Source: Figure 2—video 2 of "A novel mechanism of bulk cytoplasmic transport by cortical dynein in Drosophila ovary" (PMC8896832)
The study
The Drosophila oocyte is fed by sister nurse cells through cytoplasmic bridges called ring canals. The authors use live imaging and germline knockdowns to ask how contents pass from nurse cells to oocyte, and what microtubules and the motor dynein do in it.

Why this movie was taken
It is part of the basic description of microtubules in live egg chambers dissected into oil and imaged by spinning disk confocal; no knockdown is mentioned. Microtubules are labelled with EMTB, the microtubule-binding domain of human Ensconsin/MAP7, fused to a fluorescent protein (EMTB-3XTagRFP; the paper also lists an EMTB-3XGFP line, and whether it appears here is unsure). In the EMTB-3XTagRFP part, ring canals are magenta (GFP-Pav). The file opens with a title card, includes whole stage 9 egg chambers and ring canal close-ups, and ends with stage 7 and stage 9 compared in two greyscale panels (probably stage 7 left, stage 9 right). The final panels' clocks read 300 sec; frame interval not stated. Scale bars: 50 µm whole chambers, 20 µm close-ups.

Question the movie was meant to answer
How do microtubules in the nurse cells and at the nurse cell-oocyte ring canals behave over time, and is it the same at stages 7 and 9?

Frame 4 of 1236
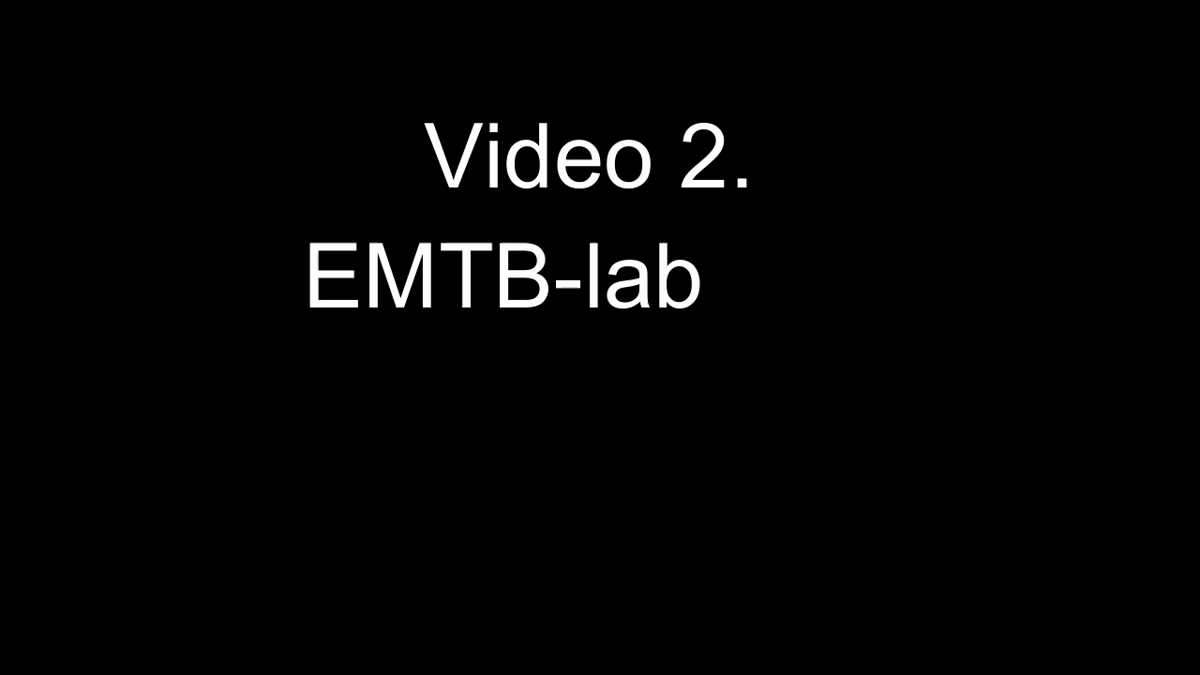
The Drosophila egg chamber is a cyst of sixteen sister germ cells wrapped in follicle cells: fifteen nurse cells and one oocyte, joined by ring canals left behind by incomplete cytokinesis. The polyploid nurse cells make RNA, protein and organelles, and the oocyte, largely silent in transcription, grows on what they send; four of them open into it directly. From other work, microtubules run through these canals, and dynein, which walks toward minus ends, is needed for the oocyte to be specified and to grow. How dynein moves so much material is less settled. It could carry cargo along fixed tracks, or, if held at the cortex, it could slide microtubules and stir or drag the cytoplasm with them.

EMTB binds along the microtubule lattice, so it should show whether nurse cell microtubules stay put, bend or travel, and whether any pass through a canal marked by the kinesin-6 Pavarotti. Comparing stage 7 with stage 9 asks whether that behaviour changes as the oocyte's growth speeds up, well before the actomyosin-driven dumping of stage 11.

No cells are visible yet: the frame holds only a partly written title naming the EMTB label, so the state of the microtubules is still unknown.

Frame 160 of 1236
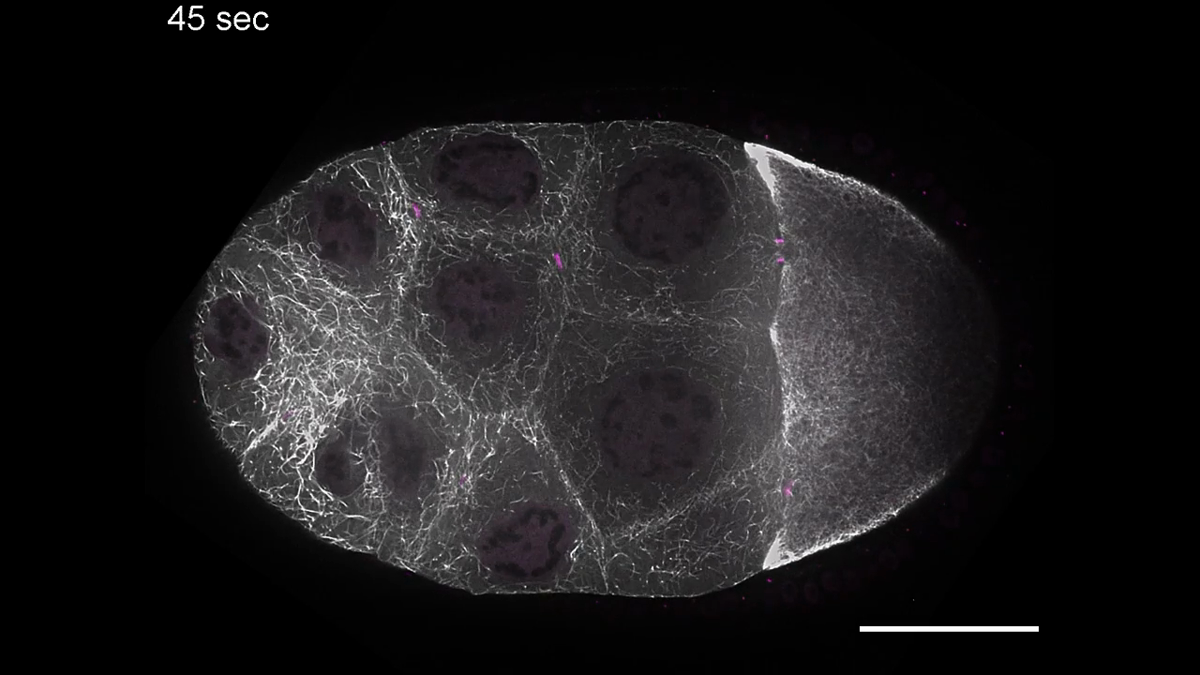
The germline now shows its microtubules. Each nurse cell in this plane fills its cytoplasm with a loose mesh of curved, often kinked filaments around a large polyploid nucleus, densest in the anterior cells. With no single organising centre or straight parallel tracks in view, cargo has no obvious highway to the oocyte. Between 0 and 45 s the curved filaments already shift and change shape while nuclei, ring canals and cell borders stay put, so the network is mobile. The bends suggest that the filaments bear force, probably from motors, though growth and shrinkage could add to the change.

The oocyte is organised differently: a fine mesh, brightest at its anterior corners and fading toward the posterior. This fits the known stage 9 pattern, in which microtubules grow mainly from the anterior and lateral cortex and Par-1 keeps their minus ends off the posterior (PMC4943857).

Pavarotti marks canals between nurse cells and at the oocyte border, where paired spots are probably one ring, about 5.6 µm wide, cut across. The authors' title claims microtubule movement into the oocyte, but at this scale no filament can be seen passing a canal, so I cannot yet confirm transit.

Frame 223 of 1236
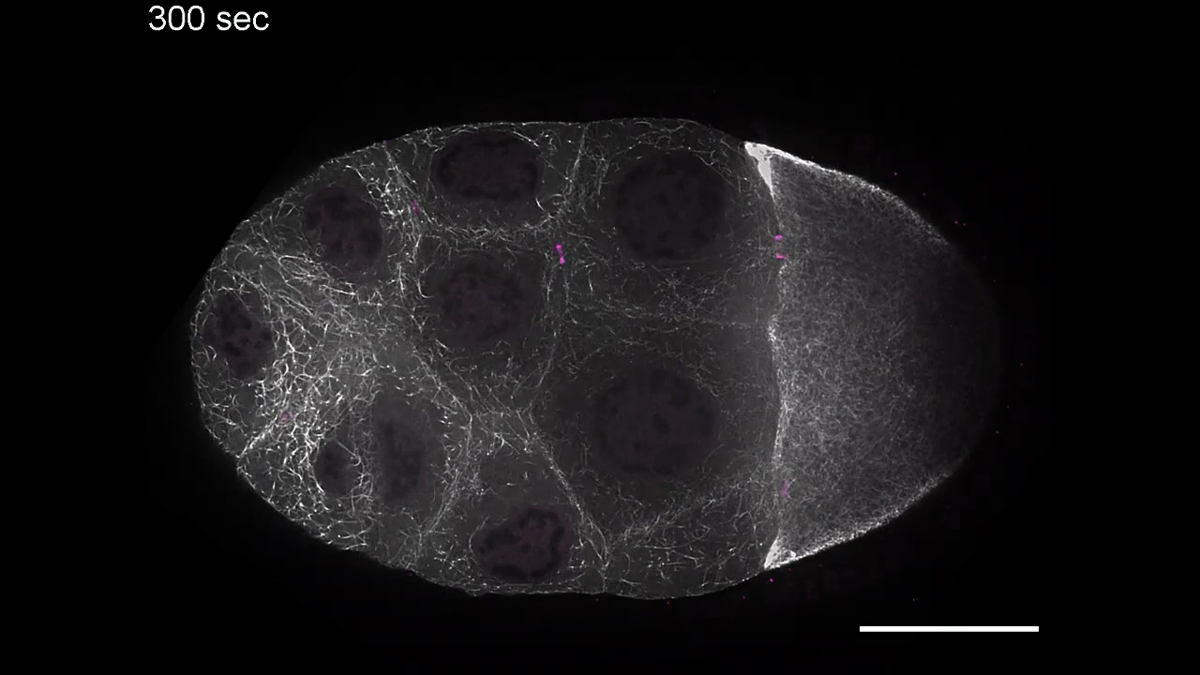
The nurse cells keep remodelling their microtubules while the cyst keeps its overall layout. Between 45 and 300 s, the curved filaments around the anterior nuclei and along nurse cell borders change so much that I cannot follow most of them, yet the dense anterior mesh and sparser cells beside the oocyte persist. Nuclei, ring canals and the oocyte border shift only slightly, so this is local filament movement or turnover rather than a wholesale displacement of cell contents. Dynein-driven sliding could bend and carry filaments; growth and shrinkage, or movement in and out of the focal plane, could contribute.

The nurse cell mesh dims gradually. Bleaching or focus drift could explain this, so it does not show that microtubules are lost to the oocyte, whose anterior-rich mesh persists.

One nurse cell canal changes from a bar to paired Pavarotti spots, supporting the ring-in-section reading. At this scale, transit through a canal remains unproven.

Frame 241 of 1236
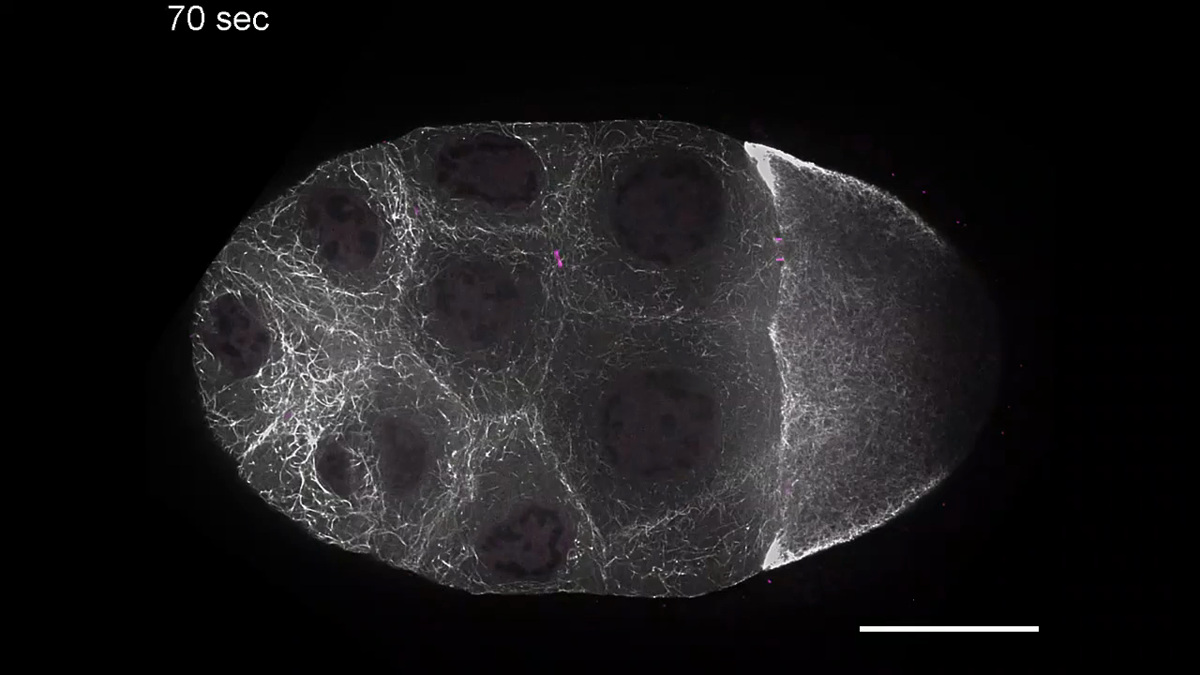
The nurse cells rearrange their microtubules within tens of seconds, much faster than the minutes-long comparison could show. The clock has jumped from 300 s back to 10 s in the same chamber, so the mesh's sudden return to brightness is almost certainly a replay, not new polymerisation.

From 10 to 70 s, the curved filaments around the anterior nuclei and along nurse cell borders change shape and position, while the dense anterior mesh and the nuclei stay put. A hooked filament beside an upper nurse cell nucleus keeps its bend from 10 to about 35 s as its surroundings change, so at least some filaments outlast the rearrangement and are probably moved or bent rather than replaced. Motor-driven sliding would fit. Turnover could still contribute, because most filaments in the crowded mesh cannot be followed this long.

Several Pavarotti-marked canals fade in or out within this minute. Since ring canals are stable structures, the focal plane is probably shifting slightly, which would also make some filaments seem to come and go. No passage into the oocyte is resolved.

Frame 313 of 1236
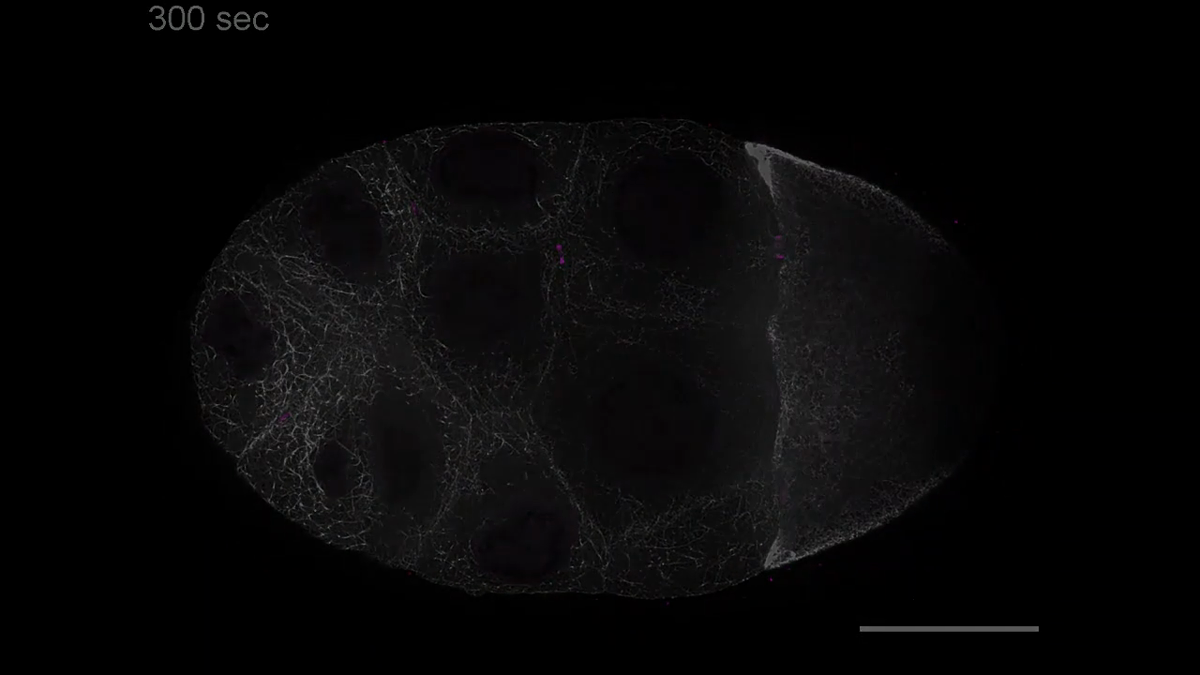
The nurse cells keep exchanging their filaments while holding the same overall arrangement, as expected of a network near steady state. From 70 to 300 s, the curved filaments around the anterior nuclei give way to differently placed ones at each 50 s step, with no clear burst, pause or drift of the whole mesh toward the oocyte. Filaments still line several nurse cell borders even as individual ones change. Something at the cortex therefore probably keeps recruiting or holding microtubules there; cortical dynein that slides them is one candidate, but nucleation or simple confinement at the border would look similar.

The oocyte keeps its anterior-rich mesh, and Pavarotti-marked canals stay in place at its border and between nurse cells. The gradual loss of nurse cell signal repeats the earlier decline because this is the same recording, so it adds no independent support. The final collapse in brightness, with the clock held at 300 s, is a fade-out, not depolymerisation. Transit into the oocyte is still unresolved.

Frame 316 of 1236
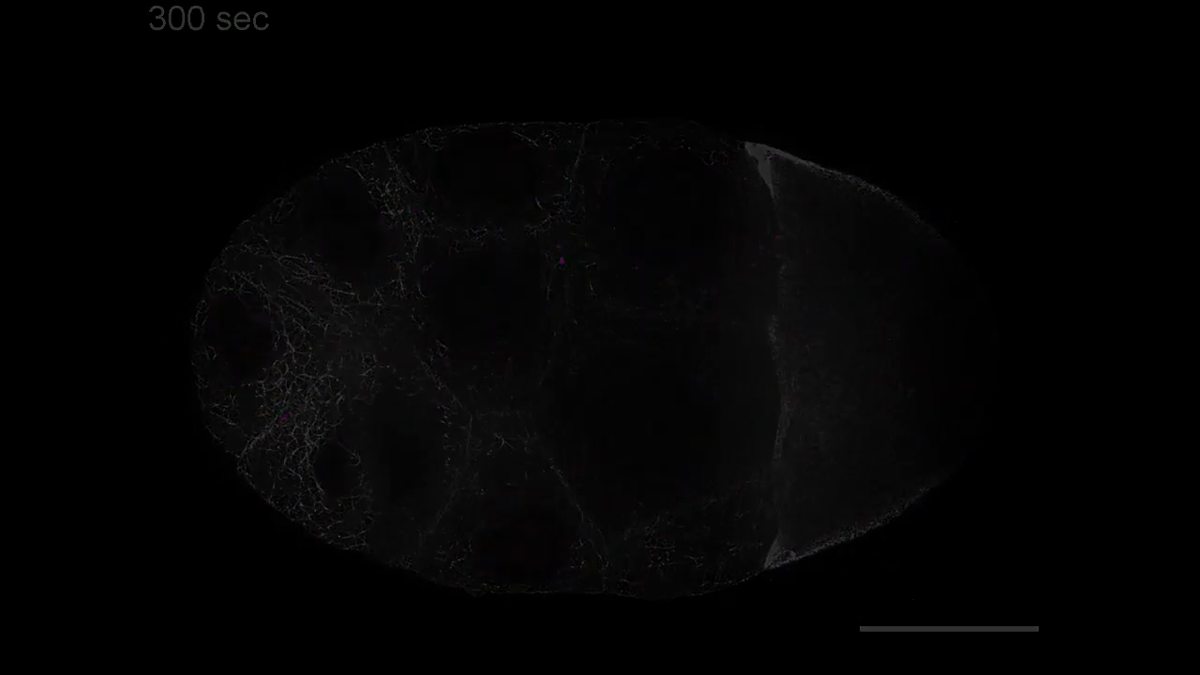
The egg chamber does nothing new here: the clock stays at 300 s and the whole picture fades out, so the microtubules have not disassembled. The thinning of the faintest filaments, and the smoothing of the oocyte's mesh into an even haze, come from the fade and say nothing about polymer.

The brightest microtubule populations are the last to remain visible: the mesh around the anterior nurse cell nuclei, the filaments along nurse cell borders, and the oocyte's anterior corners. This matches the distribution seen throughout the recording.

The whole-chamber view therefore ends having shown a nurse cell network that rearranges within tens of seconds while its overall layout persists. It does not show whether those filaments slide, turn over or pass through Pavarotti-marked canals. Deciding that needs single filaments followed at a canal, at higher magnification.

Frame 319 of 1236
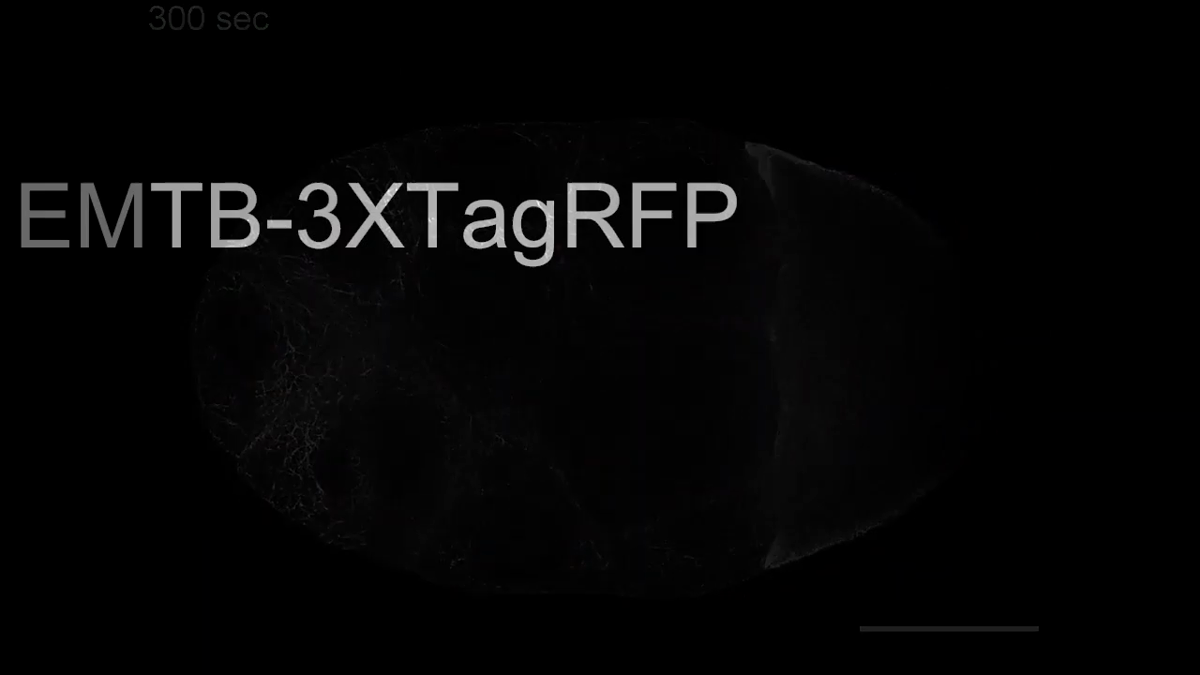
The egg chamber shows no new behaviour: the clock still reads 300 s, and the last traces of the anterior nurse cell mesh and the oocyte's anterior corners are fading out under a new title. The microtubules have not come apart; the recording has simply ended.

The title names EMTB-3XTagRFP, so the next section probably uses this label too, with Pavarotti marking the canals. EMTB binds along the whole filament and does not mark plus or minus ends, so it cannot by itself give microtubule polarity or the direction in which dynein would walk. It can still help separate mechanisms: a sliding microtubule should shift along its whole length, keeping its bends or bright patches, whereas a growing or shrinking one changes at an end while the rest stays put. The whole-chamber view could not make that distinction, and transit into the oocyte remains untested.

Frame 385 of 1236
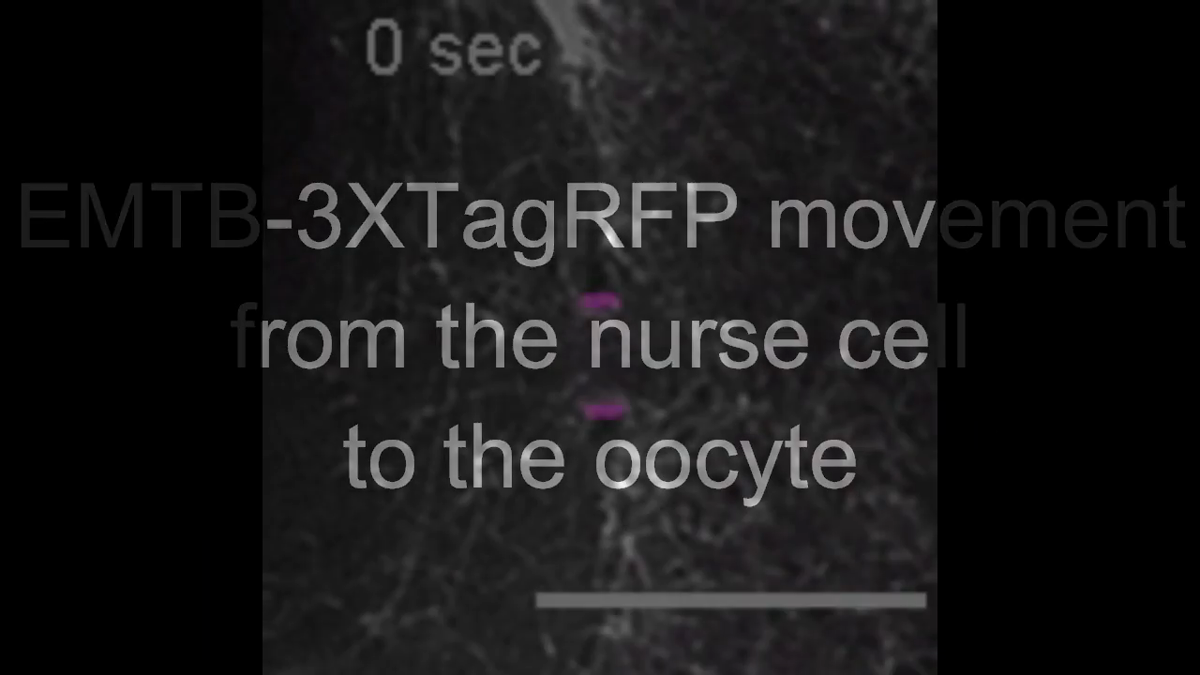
The nurse cell and oocyte are now enlarged at a single ring canal, close enough to test whether microtubules cross. This is the same TagRFP chamber and the same recording as the whole-chamber view, not a second sample. Two Pavarotti spots about 5.7 µm apart mark the ring cut across its middle. An opening that wide could admit many 25 nm microtubules, or bundles and organelles, so space alone should not prevent passage.

The two cells keep their different networks right up to the border: the nurse cell has sparser, longer strands, while the oocyte has a denser, finer mesh. Brighter filaments run along the shared border on either side of the canal. They could belong to either cortex, since the oocyte's anterior cortex anchors minus ends from which microtubules grow (PMC4943857), and cortical dynein could also hold filaments there.

The clock reads 0 s and the title still covers the canal lumen, so neither filaments spanning it nor any movement can be judged yet; the stated direction of travel is still the authors' claim.

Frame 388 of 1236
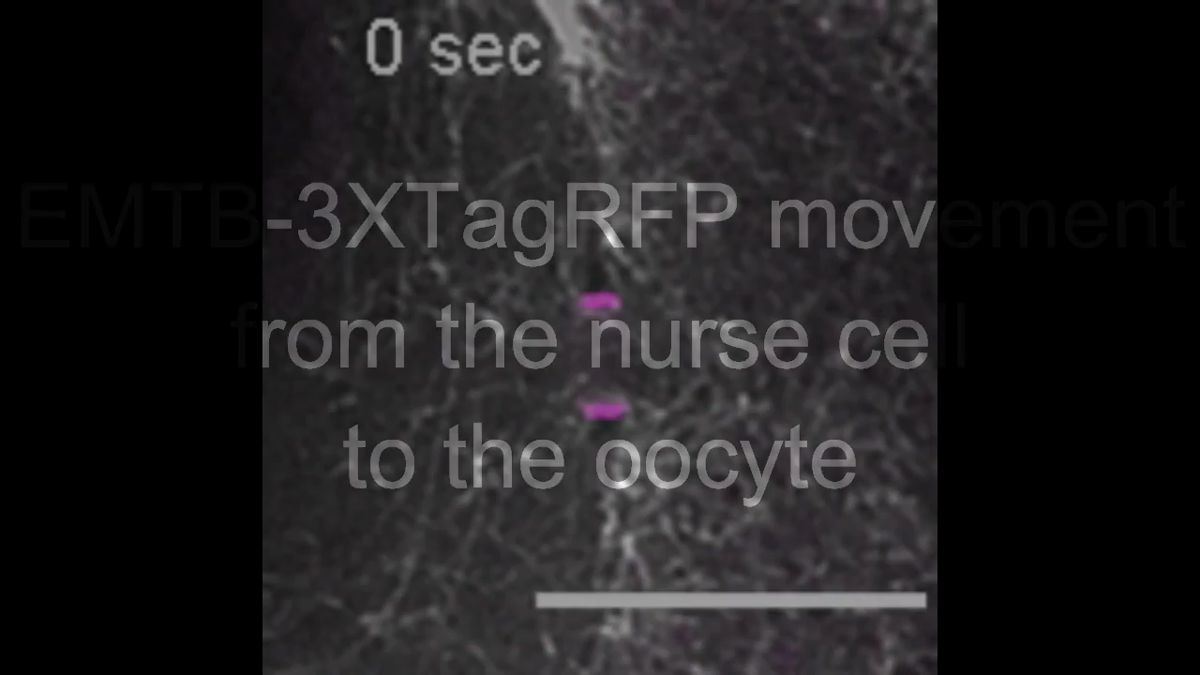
The germ cells have not changed: the clock still reads 0 s, and the same filaments brighten in place as the picture fades in, so this is neither polymerisation nor entry into the oocyte.

The clearer view does show how microtubules lie around the canal. On the oocyte side, short curved filaments come close to the lower Pavarotti-marked rim. Along the shared border, brighter strands converge and fork, but the patches just outside each rim spot look dark. Ring canals are known to carry a dense actin lining inside their rim, and the membranes and cortex around them probably also leave little room for filaments, though the patches could simply lie out of focus.

Filaments close to the rim on the oocyte side might have come through the canal or grown from the oocyte's own anterior cortex. A still image cannot separate these, and the fading title still covers part of the lumen.

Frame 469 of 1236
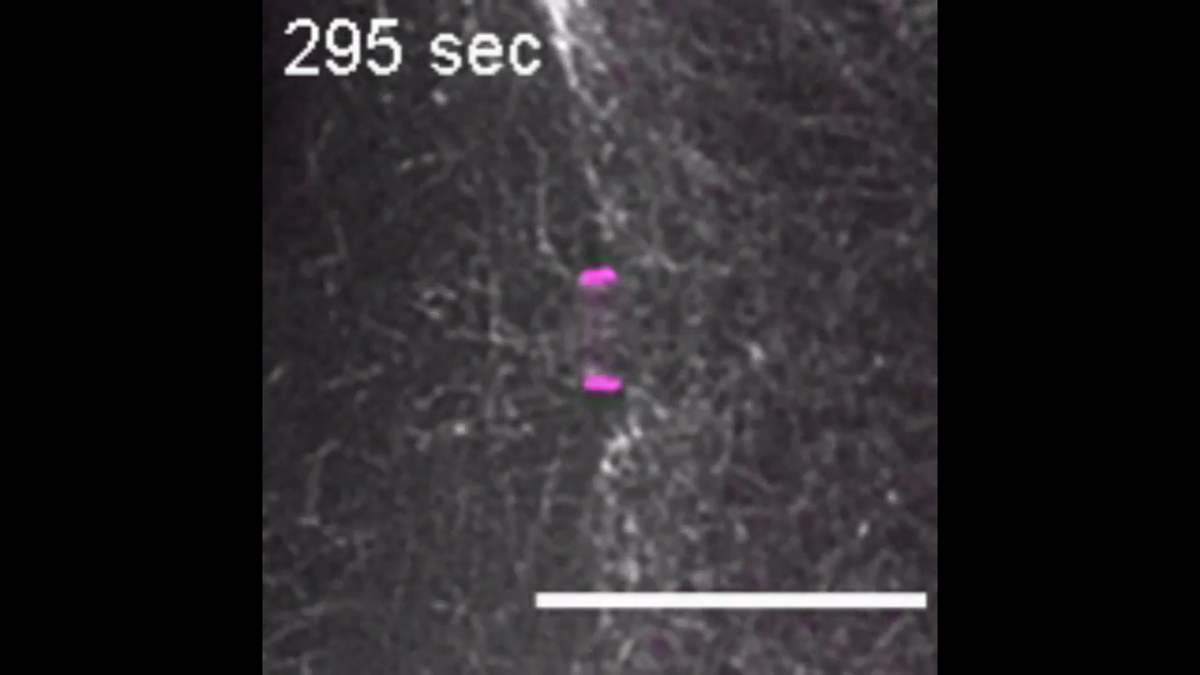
The oocyte's microtubule mesh just beyond the canal moves away from the nurse cell at about 0.02–0.03 µm/s, while the mesh along the border beside the canal shows almost no net movement. Motion confined to the mouth of the canal fits nurse cell material entering there, rather than drift of the whole chamber. The push fades within about 8 µm, and deeper oocyte mesh creeps back toward the canal.

The nurse cell remakes its network within about a minute: long curved strands reach toward the rim at 10 s, a long oblique strand points at the lower rim by 85–95 s, and mostly shorter pieces remain by 295 s. A hooked filament and, later, a bright rod near the canal each stay recognisable for tens of seconds while shifting, so existing filaments are being moved and bent as well as any turned over.

The lumen is occupied too. An oblique filament spans it and reaches the oocyte side at about 195 s, and bright ones lie in it from 210 to 270 s, so microtubules probably do enter the canal, though none is followed from one cell to the other. The dark patch hugging the lower rim may be exclusion of microtubules or an image-processing halo.

